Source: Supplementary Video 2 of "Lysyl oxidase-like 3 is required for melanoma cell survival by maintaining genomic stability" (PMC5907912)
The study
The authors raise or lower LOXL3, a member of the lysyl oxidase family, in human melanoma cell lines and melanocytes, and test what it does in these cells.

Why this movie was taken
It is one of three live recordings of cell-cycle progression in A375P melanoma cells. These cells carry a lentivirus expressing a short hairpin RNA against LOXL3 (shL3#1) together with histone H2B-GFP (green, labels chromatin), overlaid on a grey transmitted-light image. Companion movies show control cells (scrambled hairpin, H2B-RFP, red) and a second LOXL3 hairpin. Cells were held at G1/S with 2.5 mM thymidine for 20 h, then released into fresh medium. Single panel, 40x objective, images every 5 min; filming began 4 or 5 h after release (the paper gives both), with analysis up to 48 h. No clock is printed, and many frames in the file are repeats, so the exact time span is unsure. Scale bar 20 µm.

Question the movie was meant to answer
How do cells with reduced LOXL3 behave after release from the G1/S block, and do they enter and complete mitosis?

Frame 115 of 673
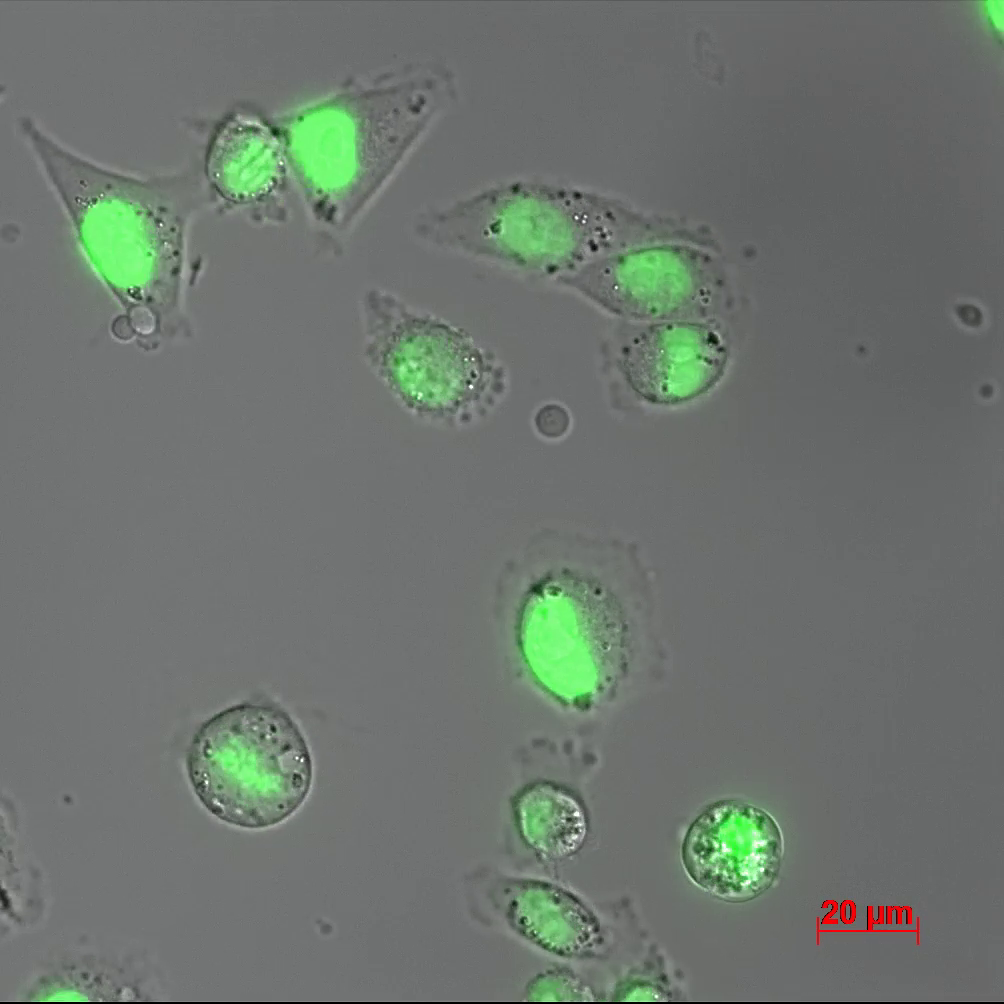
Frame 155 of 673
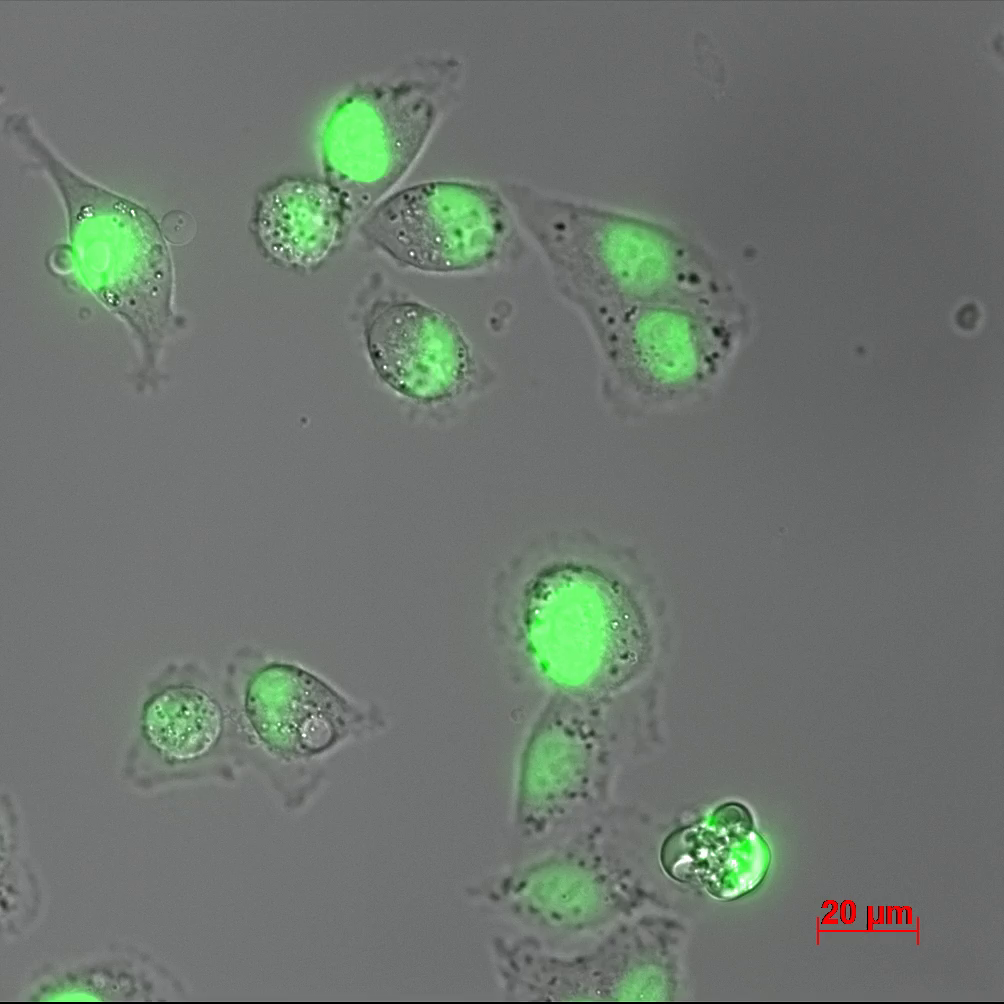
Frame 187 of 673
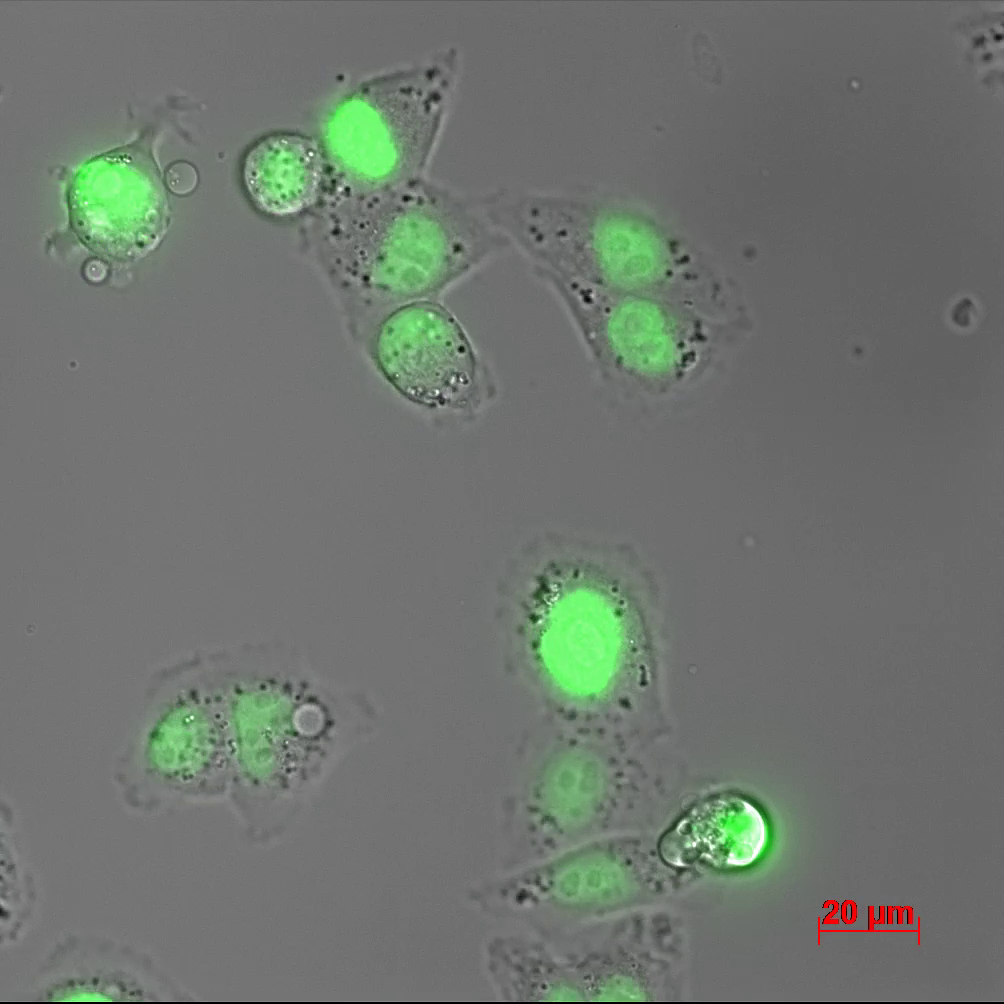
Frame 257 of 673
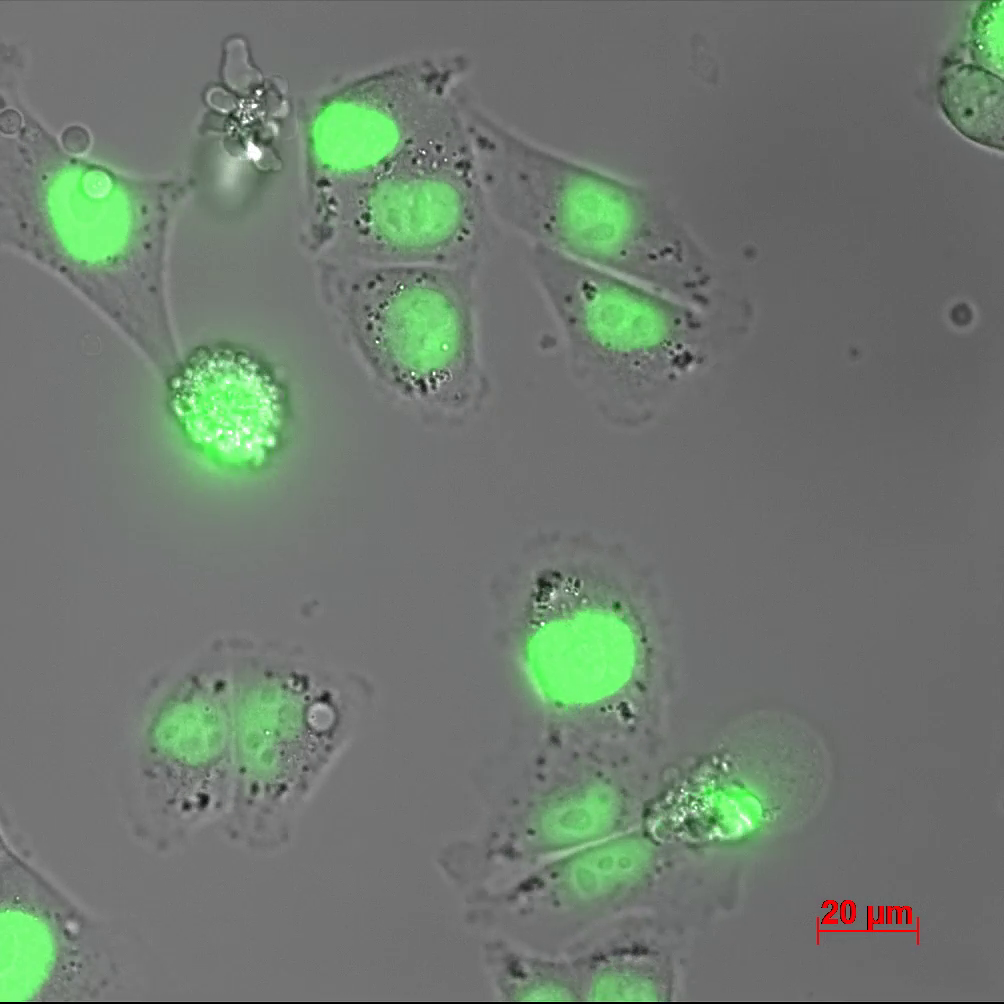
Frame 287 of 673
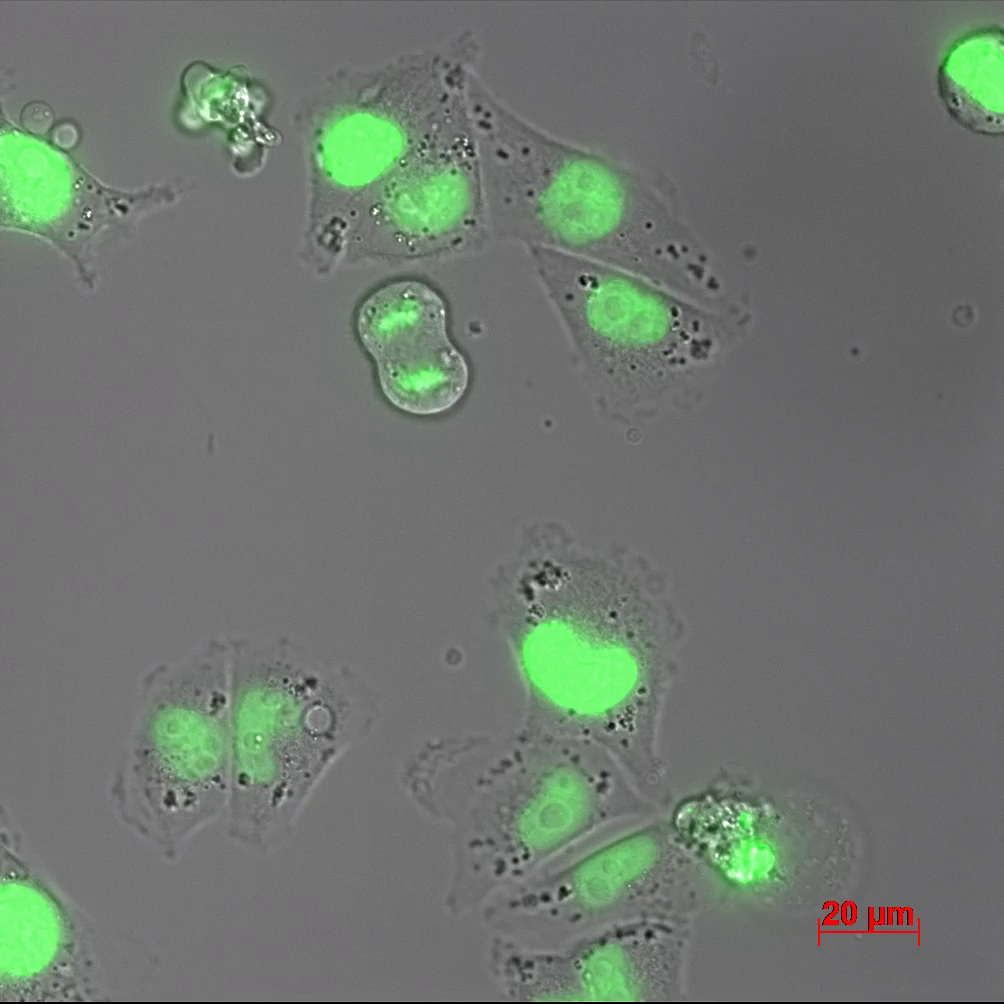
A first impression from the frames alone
Daughters of the two long plate holds show no confirmed second division. Seen: the polygonal and lower-left cells hold a plate for about 13 and 11 exposures (notes). Of their four daughters, one dies from interphase near 479 and the other three are not clearly seen to divide again. The quickly dividing flat upper cell has two daughters that both divide again (287, 326). Known: in p53-competent cells, prolonged mitosis can arrest daughters through the 53BP1-USP28-p53 mitotic stopwatch, and A375-derived cells are generally p53 wild type. Inference: a mild spindle or replication defect after LOXL3 knockdown may be converted into a delayed daughter arrest, explaining poor growth although mothers divide. Against a simple rule: the fast rightmost upper cell's daughters also do not redivide. The late bottom-edge mitosis has hidden ancestry and could belong to the polygonal lineage.

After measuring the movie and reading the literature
Slow-dividing mothers' daughters stop, but so do others
After LOXL3 was lowered, none of the four daughters of two slow-dividing melanoma cells was seen to divide again, but two daughters and four granddaughters of quickly dividing cells in the same field also stopped, so this movie does not show that slow mitosis caused the stop.

When a cell takes too long in mitosis, its daughters can remember the delay and stop dividing. The first reader suspected this in LOXL3-depleted melanoma cells. The tests that would show it (p21 and p53 in the same daughters, 53BP1 or USP28 loss, equal holds in control cells) cannot be run on this file, so the cause stays untested.

What is seen holds. Among 280 different exposures, two mothers kept a plate for about 12-13 and 11-12 exposures, and none of their four daughters was seen to divide again. One died from interphase; three went undivided for 221-237 exposures, one with uncertain identity at the bottom edge. The stated 5 min interval would give an 8 h control cycle; about 10 min is likelier (inference), making the holds about 2 h.

The comparison does not support the rule. Of four fully followed daughters of quick mothers, two divided again after about 101 and 116 exposures and two did not in 263. A bottom-edge division probably adds a third, about 206 exposures old. That is 2 of 4, or 3 of 6, against 0 of 4: one-sided p 0.21 or 0.17, in the expected direction but from two slow mothers. The quick family that did redivide then stopped: none of its four granddaughters divided in 145-160 exposures, and one died. These windows are short, because one control daughter of a quick mitosis waited about 200 exposures while its sister took 96. The second-hairpin movie had only two recognised mitoses.

The simplest account is that depleted cells increasingly leave the cycle whatever the length of their mother's mitosis. Here that rests on 6 of 8 followed quick-mitosis descendants not redividing. The paper reports fewer mitotic entries and longer prophase and metaphase, and p27 and p21 up, cyclins A and B1 down and more damage foci. Against it, one family kept near-normal timing for a generation, and Supp. Fig. 6a shows G0/G1 fractions in shL3#1 much like control. Inherited damage is a close rival: the lobed nucleus of one slow-mother daughter and known damage-to-p21 transmission would suit it.

A stopwatch is not excluded. The holds fall in the range that lengthens G1 in RPE1 cells, but many cancer lines lack it, p53 was not maintained, and A375's status could not be checked. The paper already contains slow mitosis and halted growth; a related glioblastoma study ties LOXL3 loss to TP53-dependent fate. Only the mother-to-daughter link is left, and this movie does not establish it.

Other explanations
1. Mitotic stopwatch (53BP1-USP28-p53). For: 0 of 4 long-hold daughters redivide against 2 of 4 (or 3 of 6); holds of about 2 h, if 10 min per exposure, fall in RPE1's 60-150 min range that lengthens G1, under the 150 min lasting-arrest limit; A375 has an inducible p53-p21 response (abstract); p53 and p21 rise early after knockdown. Against: 2 mothers only; quick families also stop; p53 is not maintained; many cancer lines are stopwatch-defective. Needed tests (p21/p53 in the same daughters, 53BP1 or USP28 knockout, equal holds in control) cannot be run on this file. About 12%.
2. Mis-segregation or inherited DNA damage, slow mitosis being a co-symptom. For: lobed nucleus in 1 of 4 long-hold daughters; micronuclei and lagging chromosomes reported; mother S-phase damage sets daughter p21. Against: no micronucleus clearly resolved here. About 18%; overlaps with the main explanation.
3. Chance or censoring alone. About 10%: 3 of 4 long-hold daughters were watched to death or 221-237 exposures, but a control cell paused about 200.
4. Knockdown dose read by H2B-GFP. Long-hold cells were the dimmest whole nuclei (35 and 32 against 55 and 61 for quick cells), opposite to a simple dose idea; brightness as dose is unverified.

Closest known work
Nearest: PMC5907912 (source; opened): long mitosis and halted growth at population level, same movie. Left as new: only the untested mother-to-daughter link.
PMC12896791 (opened at passages): LOXL3 loss in glioblastoma lines gives mitotic defects with TP53-dependent fate, apoptosis in wild type and senescence in mutant. Same gene and a mitosis-to-fate idea; different cells, and no daughter tracking in the passages read.
PMC12550545 (opened at passages): stopwatch review with RPE1 thresholds and defective cancer lines; not LOXL3.
PMC5364389 (opened at passages): mother S-phase damage sets p21 and daughter arrest; a rival without mitotic delay.
PMC12815461 (opened at passages): GMCL1 limits stopwatch output; no A375 passage returned.
PMC8909883 (opened; search for mitosis, p53, daughter, senescen gave no match): LOXL3 in melanoma progression.
Abstract only: PMC4946878 (53BP1/USP28 arrest), PMC11821534 (MDM2 timer), PMC6600429 (p53-p21 in A375).
PMC11621110 (Meitinger 2024) not in the collection, so A375 stopwatch status is unchecked.

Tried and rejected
Late bottom-edge mitosis as polygonal lineage: frame-by-frame and green-only views favour a neighbour from a quick mother, though nuclei overlap at the edge.
Rounded rightmost cell at the end as a mitosis: nucleus stays intact.
Control cell rounded from the start as a prolonged mitosis: chromatin condenses only about e24-25, split by e28.
Brightness as the cause of long holds: these cells are the dimmest.
Fusion or failed cytokinesis in the lower-left pair: a boundary line persists over 100 exposures; later overlap cannot be told from fusion.
Missed redivision of the granddaughters: rechecked every third exposure, none seen.
My first draft counted 2/6 quick daughters as redividing; two of those six are edge cells with uncertain or unknown fate, so the count is now 2 of 4 (3 of 6).

